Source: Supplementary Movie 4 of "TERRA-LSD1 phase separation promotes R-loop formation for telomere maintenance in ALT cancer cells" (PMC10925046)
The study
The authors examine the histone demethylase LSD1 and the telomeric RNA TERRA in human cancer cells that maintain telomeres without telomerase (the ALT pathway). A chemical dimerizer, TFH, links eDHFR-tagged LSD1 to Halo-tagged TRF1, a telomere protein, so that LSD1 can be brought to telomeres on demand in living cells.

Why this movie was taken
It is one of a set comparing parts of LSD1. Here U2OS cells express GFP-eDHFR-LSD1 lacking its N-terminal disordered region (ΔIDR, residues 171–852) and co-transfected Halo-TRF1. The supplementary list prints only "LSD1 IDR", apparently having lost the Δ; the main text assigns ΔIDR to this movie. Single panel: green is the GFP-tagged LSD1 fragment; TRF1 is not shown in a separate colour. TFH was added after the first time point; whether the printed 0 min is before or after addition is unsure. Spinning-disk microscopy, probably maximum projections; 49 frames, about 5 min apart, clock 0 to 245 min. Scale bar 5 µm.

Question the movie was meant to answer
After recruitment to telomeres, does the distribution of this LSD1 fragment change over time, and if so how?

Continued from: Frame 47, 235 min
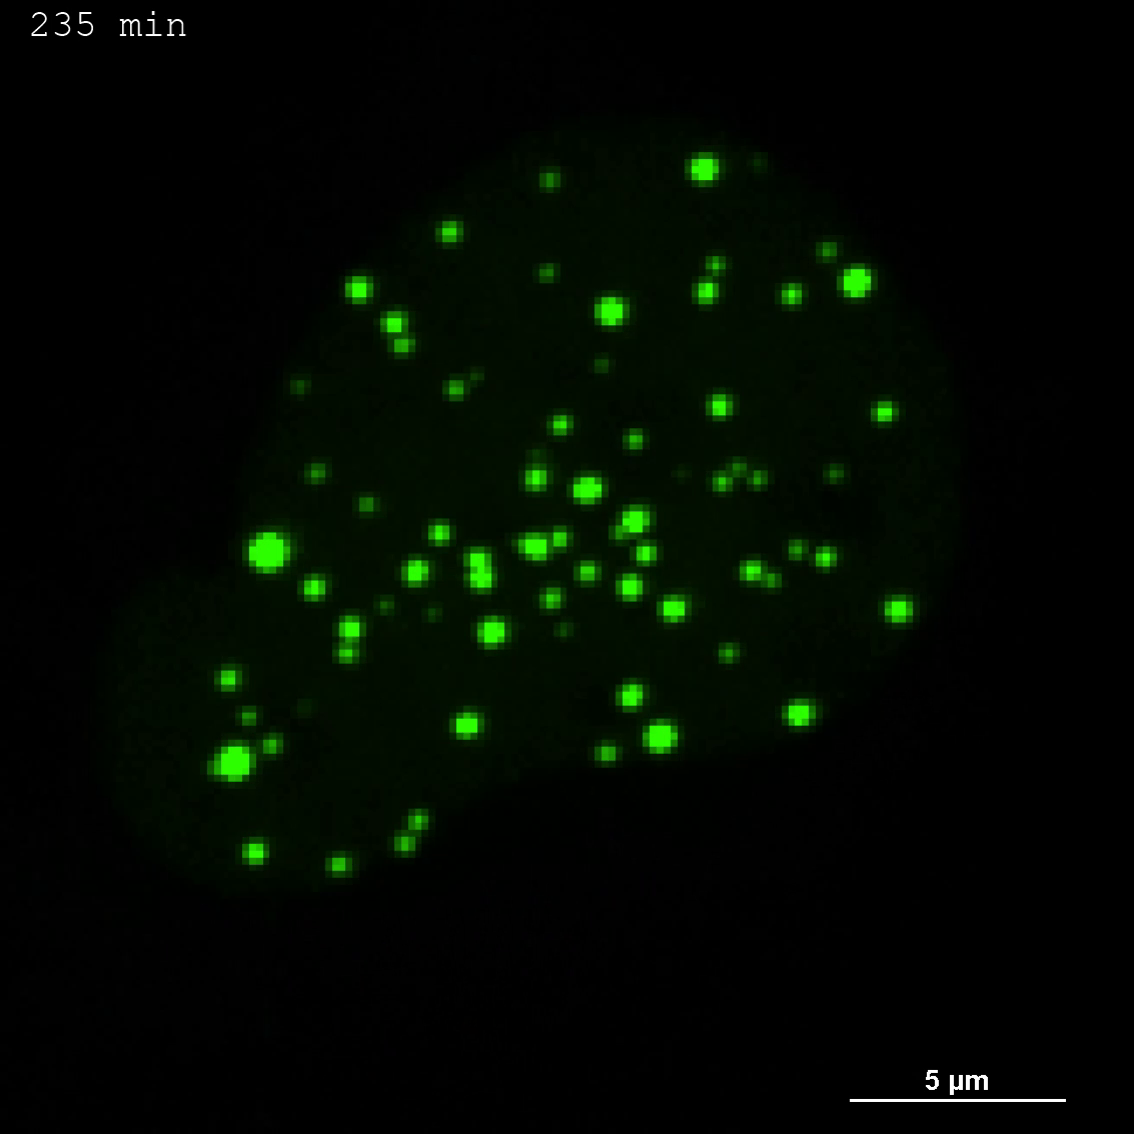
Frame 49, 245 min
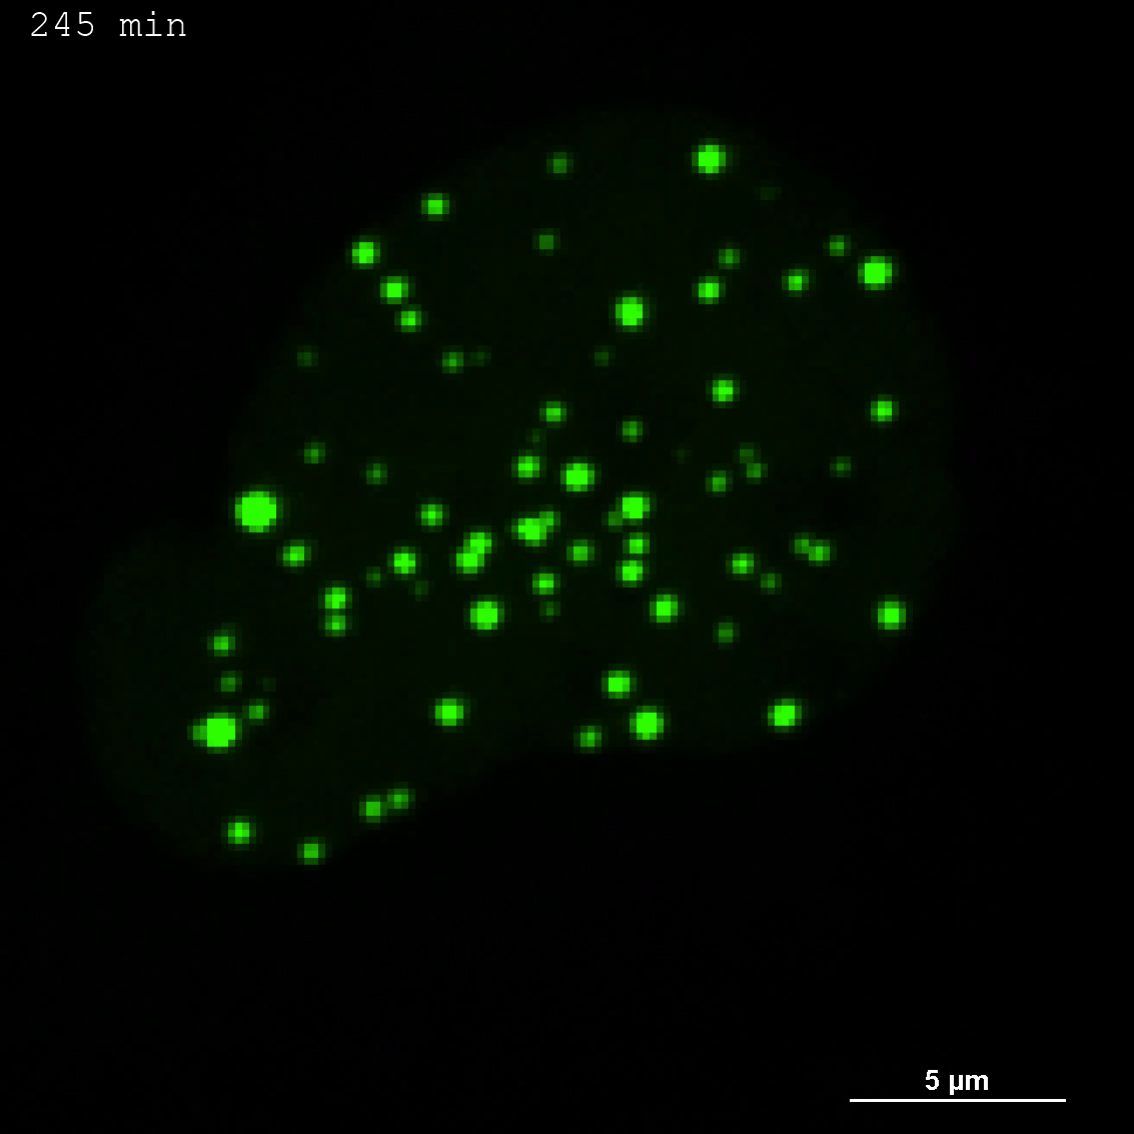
The ΔIDR-coated telomeres end as they have behaved for most of the recording, trading contacts while coarsening very little. A central bright pair pulls apart slightly and closes back into a touching doublet. Several close pairs open by 0.2–0.3 µm, while one near the nuclear margin tightens from about 0.7 to 0.4 µm. One member of a trio stands away as the other two close up. The lower doublet swings round without parting, again suggesting tethering. The large lower focus keeps its outer shoulder, so its earlier capture was probably reversible.

The nucleus turns unevenly, carrying the side with the largest focus about 1 µm while the opposite edge barely moves.

Just over 70 foci remain, against roughly 90 at 0 min, and a typical telomere carries more than twice its starting signal, over a faint unbound pool. In this cell, the folded fragment accumulates without the disordered tail and accompanies some joins that have held for an hour or more, but most contacts reverse. Whether the tail changes the rate of clustering cannot be read from this cell alone; that needs tail-containing LSD1 and an inert tethered control.

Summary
In U2OS cells, Halo-TRF1 binds telomeric repeats, and TFH links it to the eDHFR-tagged LSD1 fragment, whose GFP should therefore report telomeres. At 0 min the fragment already occupies roughly 90 foci, so recruitment is probably under way. A typical focus then brightens a little over twofold, fastest early on, and levels off at about 85–105 min. The number of foci falls to just under 80 by 59 min and to just over 70 at 245 min.

Throughout, telomeres meet and part as chromatin moves and the nucleus turns and deforms. Many apparent joins reverse: the bright pair below the central crowd closes and reopens between 135 and 210 min, and the large lower focus probably releases a telomere it took in around 205 min. Others hold to the end: a pair at the nuclear edge opposite the largest focus (by 54 min), a marginal pair (by 74 min), the companion of the largest focus (by 79 min), a central pair (by 155 min) and a doublet between the largest focus and the crowd (by 175 min). Several of these are as bright as their parts together, as real fusion predicts. A nuclear haze of unbound fragment fluctuates and then rises after 190 min without dimming of the foci. ALT recombination, chromatin motion or adhesion by LSD1's folded domains, possibly through RNA, could explain the contacts; in U2OS, depleting TERRA reduces telomere clustering [PMC9527253].

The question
Yes, the distribution changes, but modestly. The ΔIDR fragment keeps accumulating on telomeres for about 1.5 h, and the foci coarsen slowly, losing roughly a fifth of their number, without collapsing into a few large clusters. The 0 and 59 min frames show most of the brightening and much of the decline; 59, 124, 185 and 245 min show the slow remainder. Few fusions need not mean that the telomeres are not cohesive: telomeres in living cells rarely coalesce because their motion is hindered, yet they do so when brought together [PMC8988007]. Depth, overlap and display saturation make counts and the brightest intensities approximate, and a focus shift dims most foci between 135 and 147 min. In Supplementary Movie 3, another GFP-tagged LSD1 construct at telomeres shows no such gain and its foci fade to about 40%, so the gain here is not seen with every tethered construct; but that is a different cell, bleaching is possible, and the supplementary list labels the two movies alike. TRF1 is not shown, and pre-TFH diffuse signal may be missing. The movie shows that accumulation and occasional lasting joins can occur without the disordered tail. Whether the tail alters clustering requires tail-containing LSD1 and an inert recruited control.

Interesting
1. Two telomeres on the inner side of the lower lobe separate to about 1.5 µm by 105 min, come together by 124 min, and then stay about 0.3–0.85 µm apart to the end, turning together without fusing. They could be tethered by recombination contacts or shared chromatin. Identity across frames is likely, and the mechanism a guess. Chromosome-specific subtelomere labels, a cell-cycle marker and faster 3D tracking would test this.

2. The largest focus is outstanding from 0 min, roughly doubles in brightness by about 30 min, and stays at the nuclear edge. It may be a very long telomere, or a cluster in an ALT-associated PML body that predates loading. Its persistence is clear; its nature is not. Telomere FISH with PML and TRF1 staining, plus imaging before TFH, would distinguish these.

3. The nucleus develops a lower lobe: its very faint outline looks a plain oval at 0 min, has a waist by 39 min and is plainly lobed at 245 min. Between 185 and 245 min the whole set turns by roughly 20–25°, with the lobe shifting relative to the main body. Cytoskeletal forces are a plausible cause. Lamin and centromere labels, actin or microtubule inhibition, and no-TFH controls would test it.

